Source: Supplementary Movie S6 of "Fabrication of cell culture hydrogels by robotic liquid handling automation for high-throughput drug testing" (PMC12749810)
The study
The authors use a liquid-handling robot to cast thin, flat fish gelatin hydrogels in standard multiwell plates, and test whether cells on them can be used for imaging-based drug assays. The cells are HaCaT, a human keratinocyte (skin epithelial) line.

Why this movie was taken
It is the plastic-substrate part of a drug test run on both hydrogel and bare plastic in 96-well plates. Cells were seeded sparsely 24 h before treatment. Imaging is label-free digital holography (HoloMonitor M4, 20x objective, 635 nm laser) inside an incubator; contrast comes from the phase shift of light (refractive index), not from a fluorescent marker. Eight panels, each one field of view. Top row: 0.1% DMSO (vehicle control), then nocodazole at 12.5, 25 and 50 ng/mL. Bottom row: Geneticin 1500 µg/mL (positive control), then paclitaxel at 0.5, 2.5 and 12.5 ng/mL. Nocodazole and paclitaxel both act on microtubules. One image per hour for 48 h; a clock is printed in each panel. Scale bars are drawn, but their length is not stated for the movie.

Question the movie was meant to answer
How do the area covered by cells and their appearance compare over time between the controls and the different drugs and doses on plastic?

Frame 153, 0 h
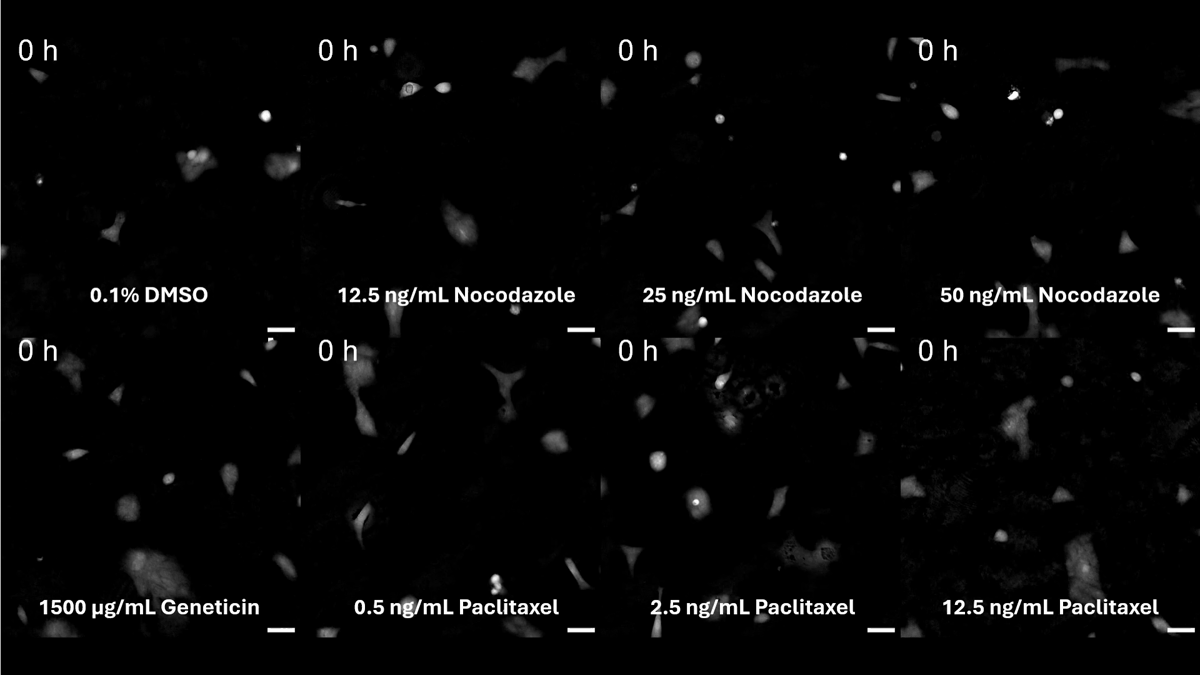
HaCaT keratinocytes are epithelial cells that grip the substrate through integrins, spread and crawl using actin, and divide roughly once a day in good culture, with daughters normally staying joined by cadherins and desmosomes as islands that merge into a sheet. Covered area therefore sums spreading, division and survival. Microtubules serve both shape and division: they carry cargo and help polarise the crawling cell, then rebuild as the mitotic spindle. Nocodazole blocks tubulin assembly and paclitaxel stabilises the polymer, yet both can leave chromosomes poorly attached, so the spindle checkpoint holds cells rounded in mitosis, after which they may die or slip out undivided. Geneticin instead disrupts ribosomal translation, a slower route to death that does not need mitosis.

At 0 h every population is sparse, covering roughly 3-8% of its field, with similar mixed shapes and no evident drug effect. Many cells are spread singly as spindles, triangles or polygons, while the larger lobed patches are probably small islands with poorly resolved borders. One spread shape in 0.5 ng/mL paclitaxel extends a forked protrusion, so adhesion and polarity are established. Compact bodies with strong phase shift are thick and rounded; they could be mitotic, poorly attached or dying, which one frame cannot separate. The DMSO field starts with least cover, so each field is best judged against its own start.

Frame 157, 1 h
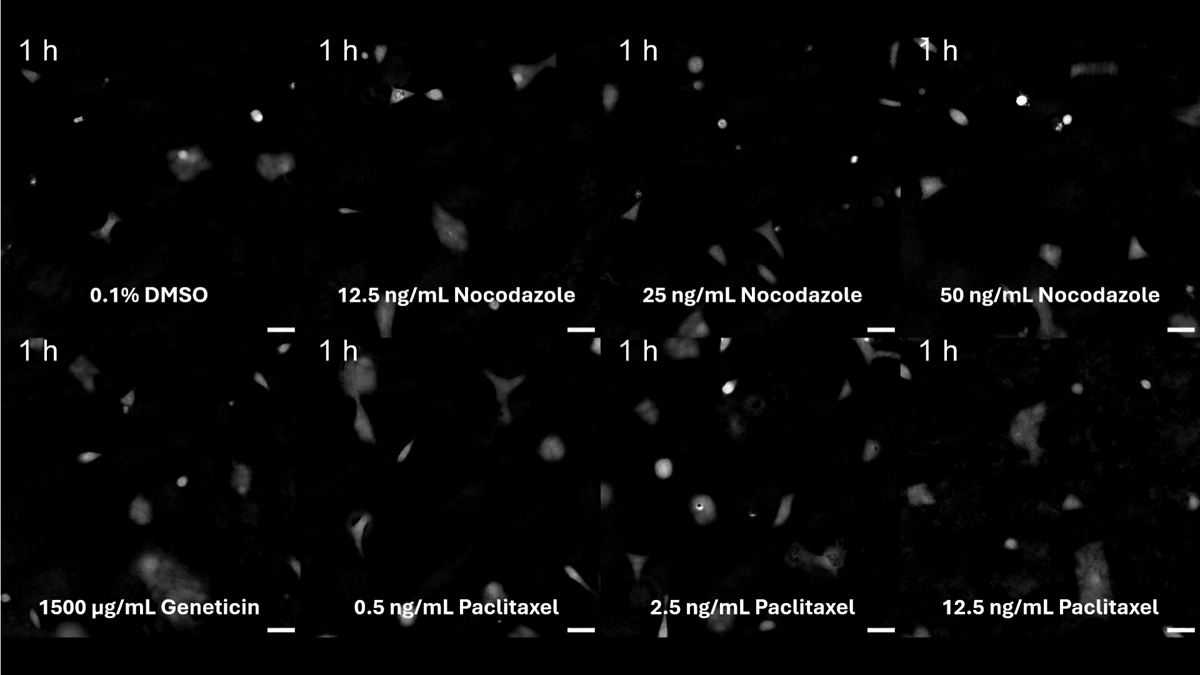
The cells keep the adhesion and shape they had at the start, and no treatment has separated from DMSO after an hour. Spread cells remain spread at every dose: the forked shape in 0.5 ng/mL paclitaxel keeps its arms, and in 12.5 ng/mL paclitaxel the large flat patches and the small discs persist. Neighbours there are displaced together, which is field drift rather than crawling.

This lag fits the drugs' likely targets. At these low doses, roughly 40-170 nM nocodazole and 0.6-15 nM paclitaxel, microtubule dynamics are probably damped without collapsing interphase shape, which actin and integrins largely hold. Arrest needs cells to reach mitosis, and with a roughly daily cycle only about 4% would enter per hour, about one cell or fewer per field. One cell in an upper island of 12.5 ng/mL nocodazole has rounded, which fits that rate and need not be a drug effect. Geneticin must first enter cells and corrupt protein synthesis.

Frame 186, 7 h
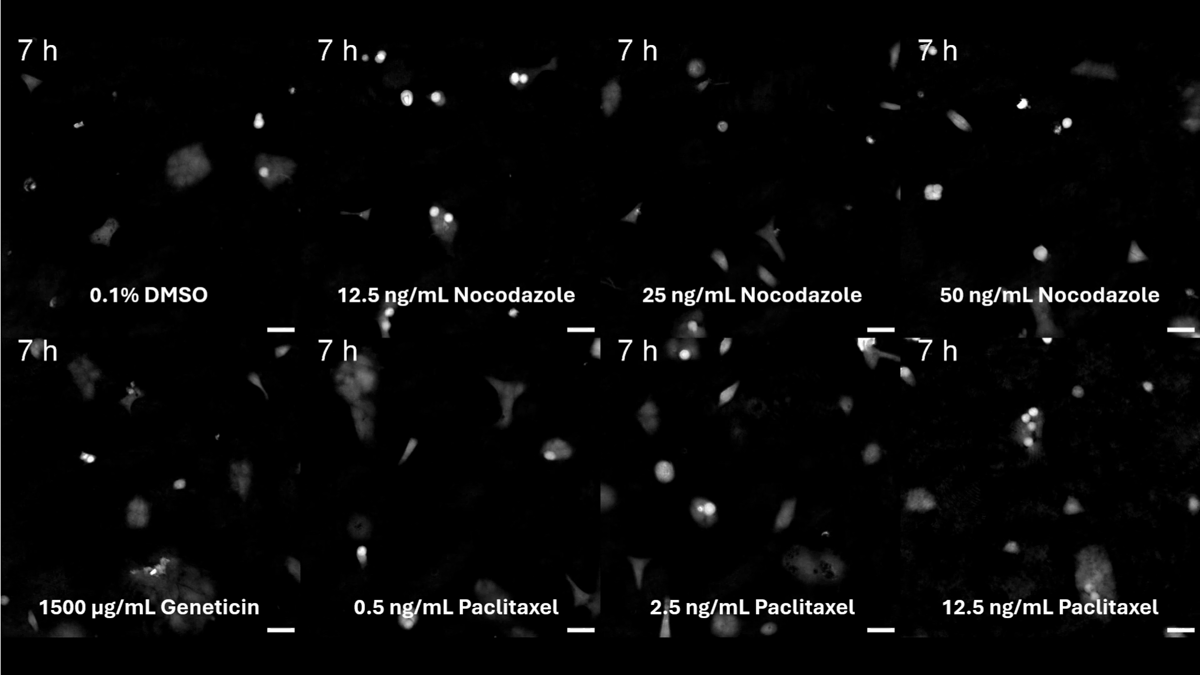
Cells are now rounding up in every condition, but the microtubule drugs seem to keep them round for longer. In DMSO, most compact bodies in the two islands appear and flatten again within about one to two hours, as in normal mitosis, although one that appears at 6 h is still round. In 12.5 ng/mL paclitaxel, several cells of one island round up together by 4 h and stay round, and 12.5 ng/mL nocodazole accumulates paired bodies from 4 h. This suggests spindle checkpoint arrest, although some pairs could be daughters slow to respread. One patch in 2.5 ng/mL paclitaxel rounds at 4 h and is flat by 5 h, so that dose does not hold every cell.

In 50 ng/mL nocodazole, a square patch turns into four touching round bodies within the last hour, so it was a four-cell island whose members, perhaps sisters, reached mitosis together. A polygonal cell there has also rounded since about 5-6 h.

Under Geneticin a spindle cell rounds at 6 h and becomes a pair, probably a division, while irregular clumps appear on the large island within an hour, suggesting blebbing and early death or debris settling.

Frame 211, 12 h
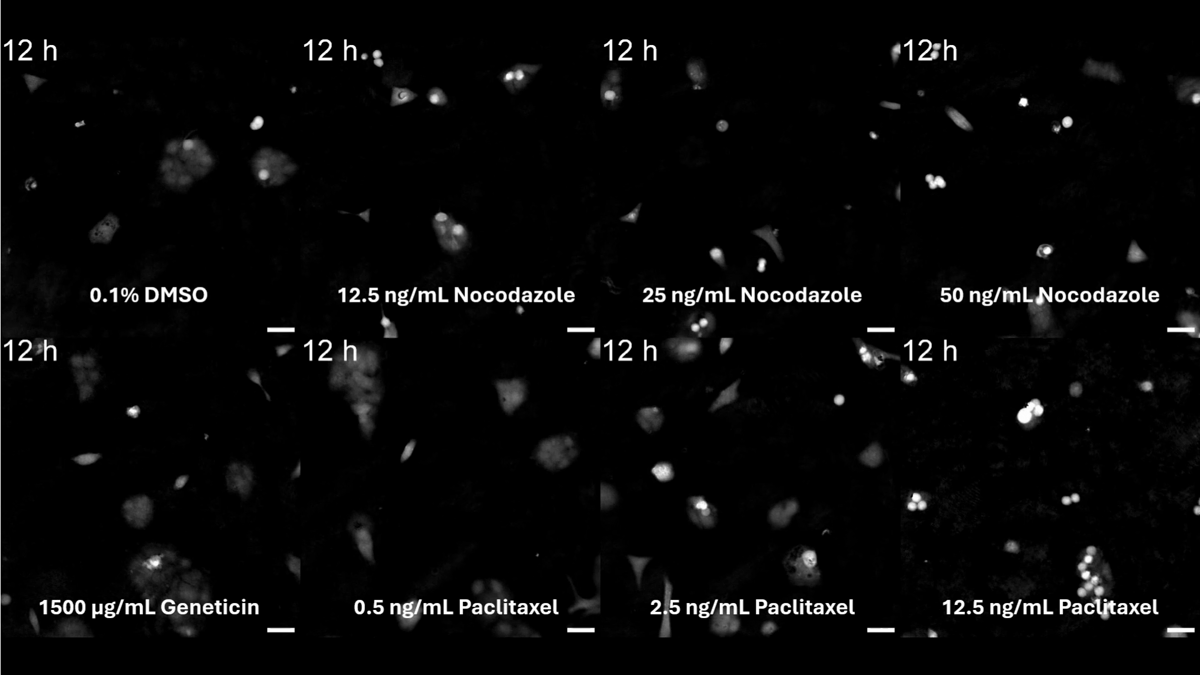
Paclitaxel now separates by dose, as expected if cells reach mitosis at different moments but only some leave it promptly. At 12.5 ng/mL, round bodies accumulate across the lower island, the left-hand island rounds into a cluster, and the upper island draws into a compact mass by 11 h, losing covered area while most cells probably remain arrested. Yet a triangular cell there rounds at 9 h and splits into two round bodies by 12 h, so division is not fully blocked. At 0.5 ng/mL, rounding lasts one or two hours before flattening, so the checkpoint is probably being satisfied. At 2.5 ng/mL, a spindle-shaped cell stays rounded for about four hours and then respreads, while a patch nearby rounds, shows two bodies and flattens within two hours, so delay is uneven.

In 12.5 ng/mL nocodazole a long-rounded cell flattens without evident separation, possibly mitotic slippage. In 25 ng/mL, a cell round at 9 h becomes two bodies by 11 h that do not respread. In 50 ng/mL, the four-body cluster persists, while the nearby cell round since about 6 h becomes a ring with a thick core, either exiting mitosis or injured.

Under Geneticin an island still rounds and reflattens, but the pair seen at 7 h is one spindle again by 8 h, so that division may have failed. One DMSO body stays round from 6 to 12 h; persistence alone does not prove drug arrest.

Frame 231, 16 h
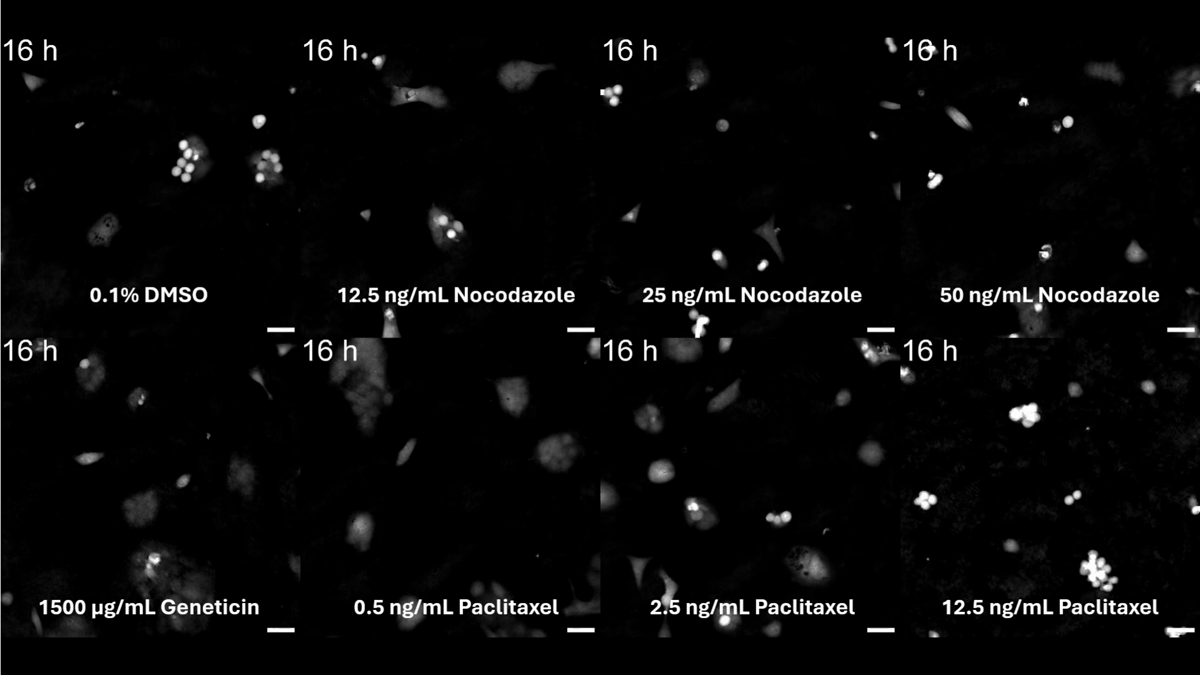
DMSO islands now round almost as fully as drug-treated ones. The larger goes from one round body at 12 h to about four at 14 h and eight at 15 h, and loses roughly 40% of its flat area while its summed phase signal, a proxy for dry mass, keeps rising; its neighbour follows by 16 h. Since islands may be clones, their cells probably reach mitosis together, with some new bodies perhaps being daughters, though detachment or stress remains possible. Accumulating round bodies are therefore weak evidence of arrest; what matters is how soon they respread.

At 12.5 ng/mL paclitaxel they have not: the pair persists throughout, and the lower island has rounded almost completely, losing its flat area. At 2.5 ng/mL, a cell round for three hours flattens at 15 h through a three-lobed form that closes into one cell, suggesting a multipolar or failed division. Islands at 0.5 ng/mL stay mostly flat.

Nocodazole looks graded too. At 12.5 ng/mL, upper cells respread broadly by 14 h; at 25 ng/mL, two clusters round up. At 50 ng/mL, the four-body cluster loses its regular shape, and the cell that left the round state at 12 h stays small and ring-like around a shifting thick core, so it may be injured or have exited mitosis abnormally.

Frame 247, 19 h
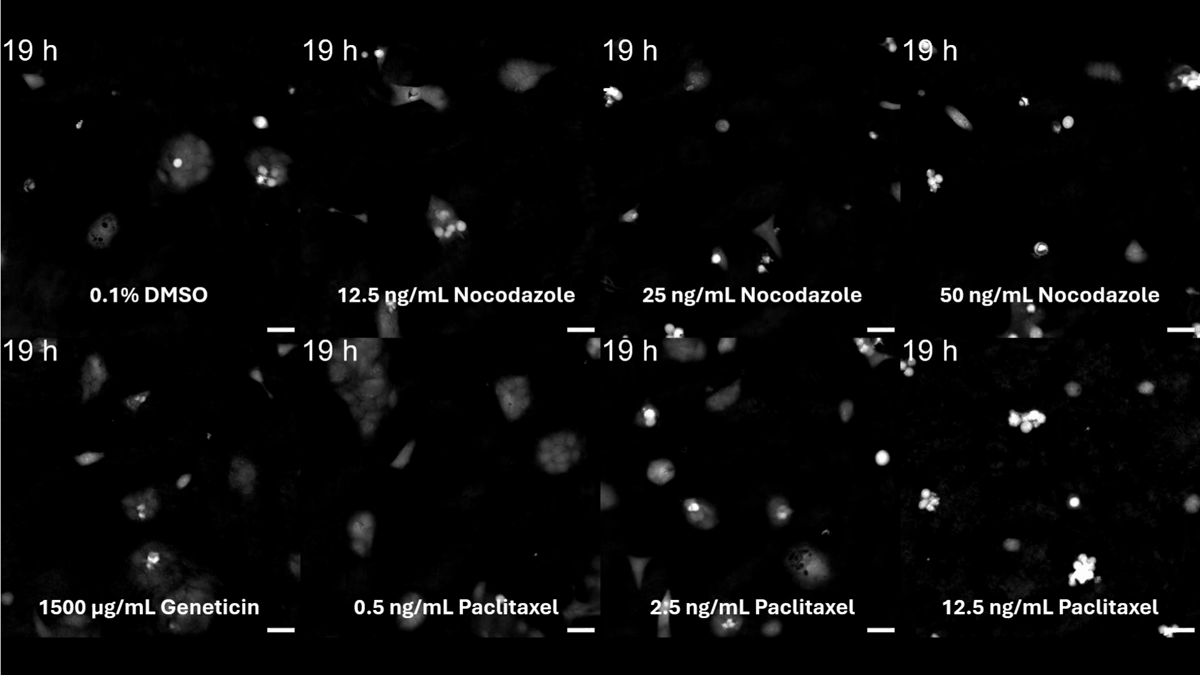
The DMSO cells pass the test set at 16 h: the island with about eight round bodies is mostly flat by 18 h and now covers more area, with one body left. Its neighbour is partway through the same change. Such rapid, collective respreading fits a roughly synchronous mitotic wave and argues against lasting stress or detachment. One exception is the neighbour's body that has been round since 6 h, which turns jagged by 19 h, so occasional cells probably die in vehicle too.

At 12.5 ng/mL paclitaxel the islands do not recover flat area. The left-hand cluster breaks into smaller, irregular lobes by 19 h, suggesting blebbing and death after prolonged arrest. Exit is possible too: one member of the pair flattens at 17 h, and its partner stays round beside or on top of it. At 2.5 ng/mL, a compact trio respreads over three hours, while a previously flat disc rounds by 18 h, so cells enter and leave at different times.

At 25 ng/mL nocodazole, one of two bodies formed by a division at about 11 h fragments at 18 h while the other stays round. At 50 ng/mL, a cluster becomes many-lobed and an island at the edge rounds up, while the ring-like cell becomes oval and then round again, still changing shape as a live cell would.

Under Geneticin, one island gains irregular compact bodies, either division or early injury.

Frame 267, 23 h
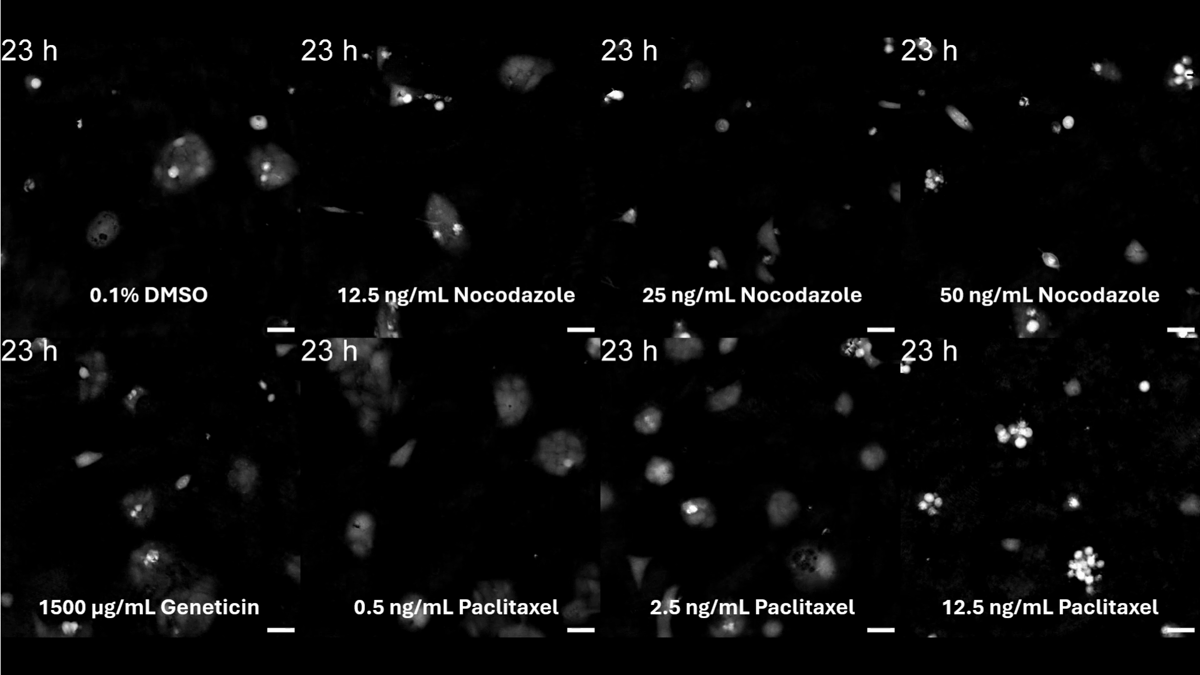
The microtubule-drug populations now split between cells that escape rounding and cells that break up. At 0.5 ng/mL paclitaxel, an island forms about three round bodies at 20 h and is flat by 21 h, as expected of prompt mitosis. At 2.5 ng/mL, the disc that rounded at 18 h shows two thick lobes at 22 h but is a single flat cell by 23 h; its summed phase signal is not halved, so cleavage probably failed after about four hours. At 12.5 ng/mL, clusters loosen into smaller bodies, the lower one markedly from 22 h, and the round partner of the former pair turns jagged. Lost cohesion and apoptotic fragmentation could both contribute. Yet another flat disc rounds at 20 h and stays round, so cells still enter probable arrest.

At 12.5 ng/mL nocodazole, one of two joined upper cells breaks into beads at 20-21 h, while the lower island flattens to two bodies. At 25 ng/mL, the partner of the fragmented cell respreads by 20 h. At 50 ng/mL, the ring-like cell sends out two points and becomes a spindle by 23 h, so it is alive and adherent. The nearby cluster sheds small fragments, supporting death there.

The second DMSO island flattens around one jagged and one small compact body, ending its wave, while about three cells of the larger island round again out of step. The Geneticin islands keep their irregular bodies but gain little area.

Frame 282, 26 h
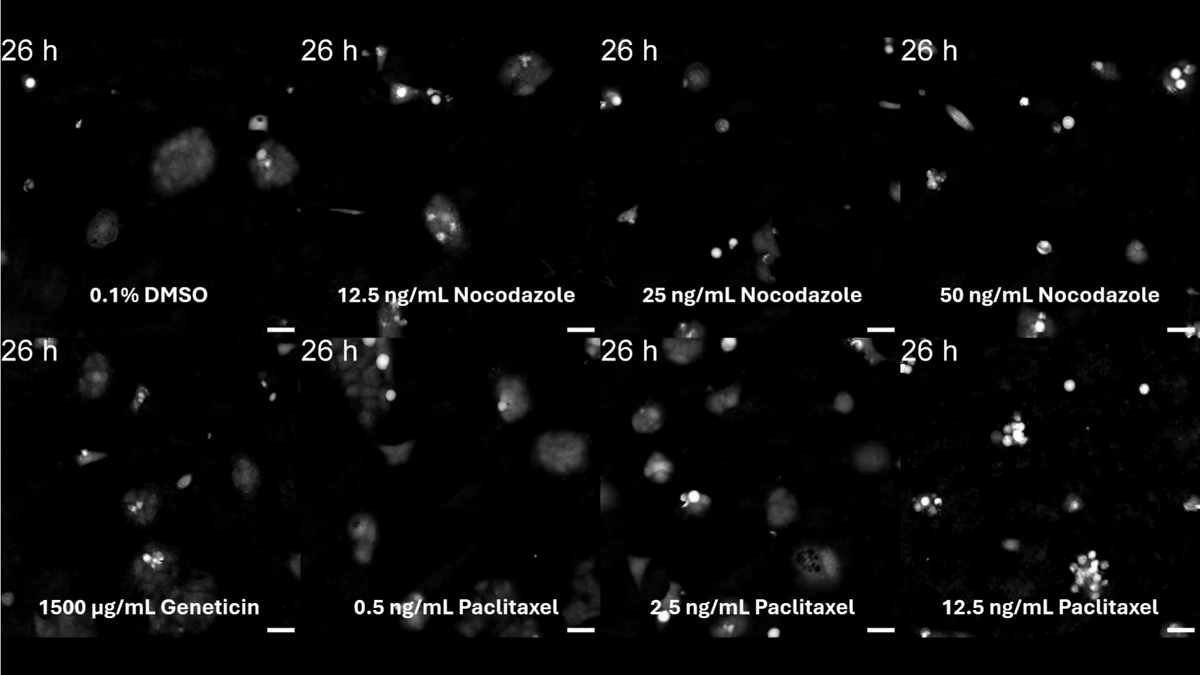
The 12.5 ng/mL paclitaxel cells are still being drawn out of the flat state: a flat cell in the upper part of the field rounds within an hour, between 24 and 25 h, and stays round, probably entering mitosis into a working checkpoint block. The older clusters move the other way, the lower one scattering into more and smaller bodies, while one lobe of the upper cluster dims, favouring breakdown over recovery.

At 0.5 ng/mL, one island loses its round body by 25 h while another develops several by 26 h, so division probably continues. At 2.5 ng/mL, the disc that escaped rounding keeps spreading thinner, reaching about one and a half times its area before rounding, still as one cell.

In 50 ng/mL nocodazole, the pointed cell rounds, elongates and rounds again in three hours. That is too reversible for mitosis; in other cells, microtubule loss releases GEF-H1 and raises RhoA-driven contractility (PMC7399486), which may explain it. At 25 ng/mL, a flat cell rounds beside a body that had sat on it since about 12 h, leaving two separate spheres; a new mitotic entry explains this better than division of the body.

The larger DMSO island is now uniformly flat. Its neighbour holds the jagged remnant and one newly rounded cell, and a single DMSO cell elsewhere has stayed round since 22 h, so slow mitosis also occurs in vehicle.

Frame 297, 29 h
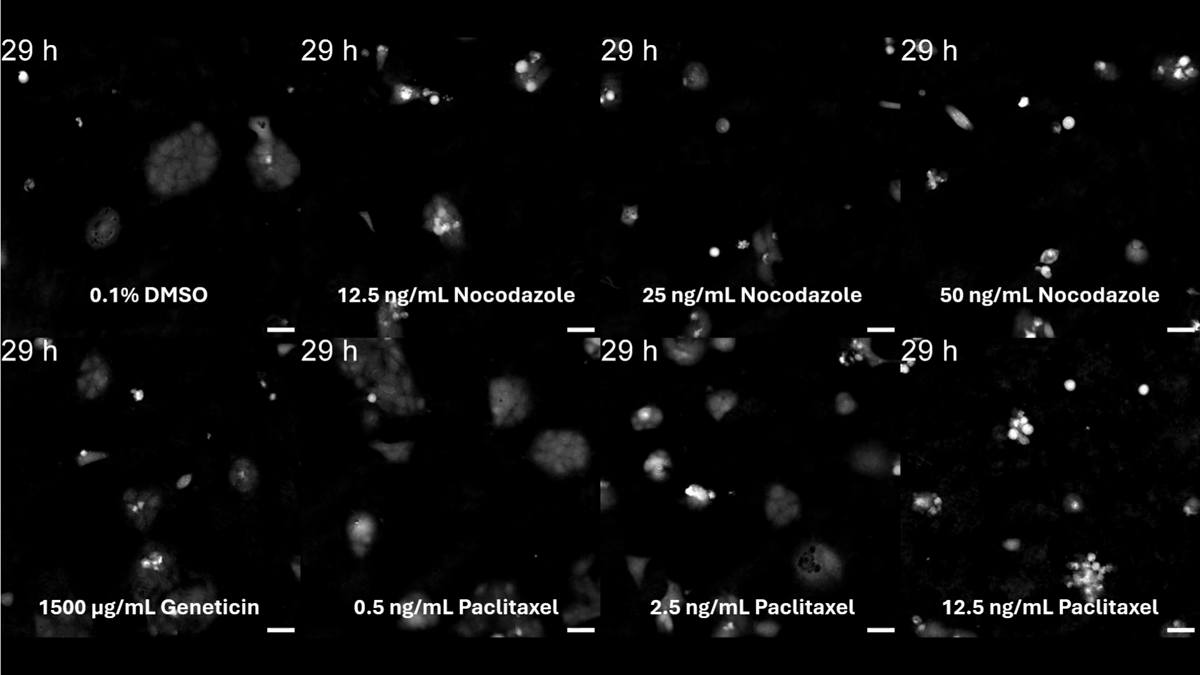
Paclitaxel at 0.5 ng/mL still lets cells pass through mitosis promptly. One island shows a single round body at 26 and 27 h, two at opposite edges at 28 h, and none by 29 h. The upper-left island also loses nearly all its round bodies and widens, resembling the larger DMSO island, whose flat cells now show distinct boundaries.

At 12.5 ng/mL paclitaxel, isolated cells stay round and clusters regain no flat area. At 2.5 ng/mL, a round body merges into an irregular mass by 28 h, with small pieces beside it at 29 h. This suggests blebbing or death, so that dose is not simply causing delay.

At 25 ng/mL nocodazole, the smaller of the two spheres shrinks into an irregular clump, making its death likely. At 12.5 ng/mL, the upper-right island gains large round bodies and the lower island's bodies gather together, suggesting renewed rounding rather than full escape. At 50 ng/mL, the pointed cell repeats its shape cycle, consistent with contractility; the irregular body beside it at 29 h was already near the lower field edge at 28 h, so it is a loose arrival rather than a daughter. Geneticin islands barely expand.

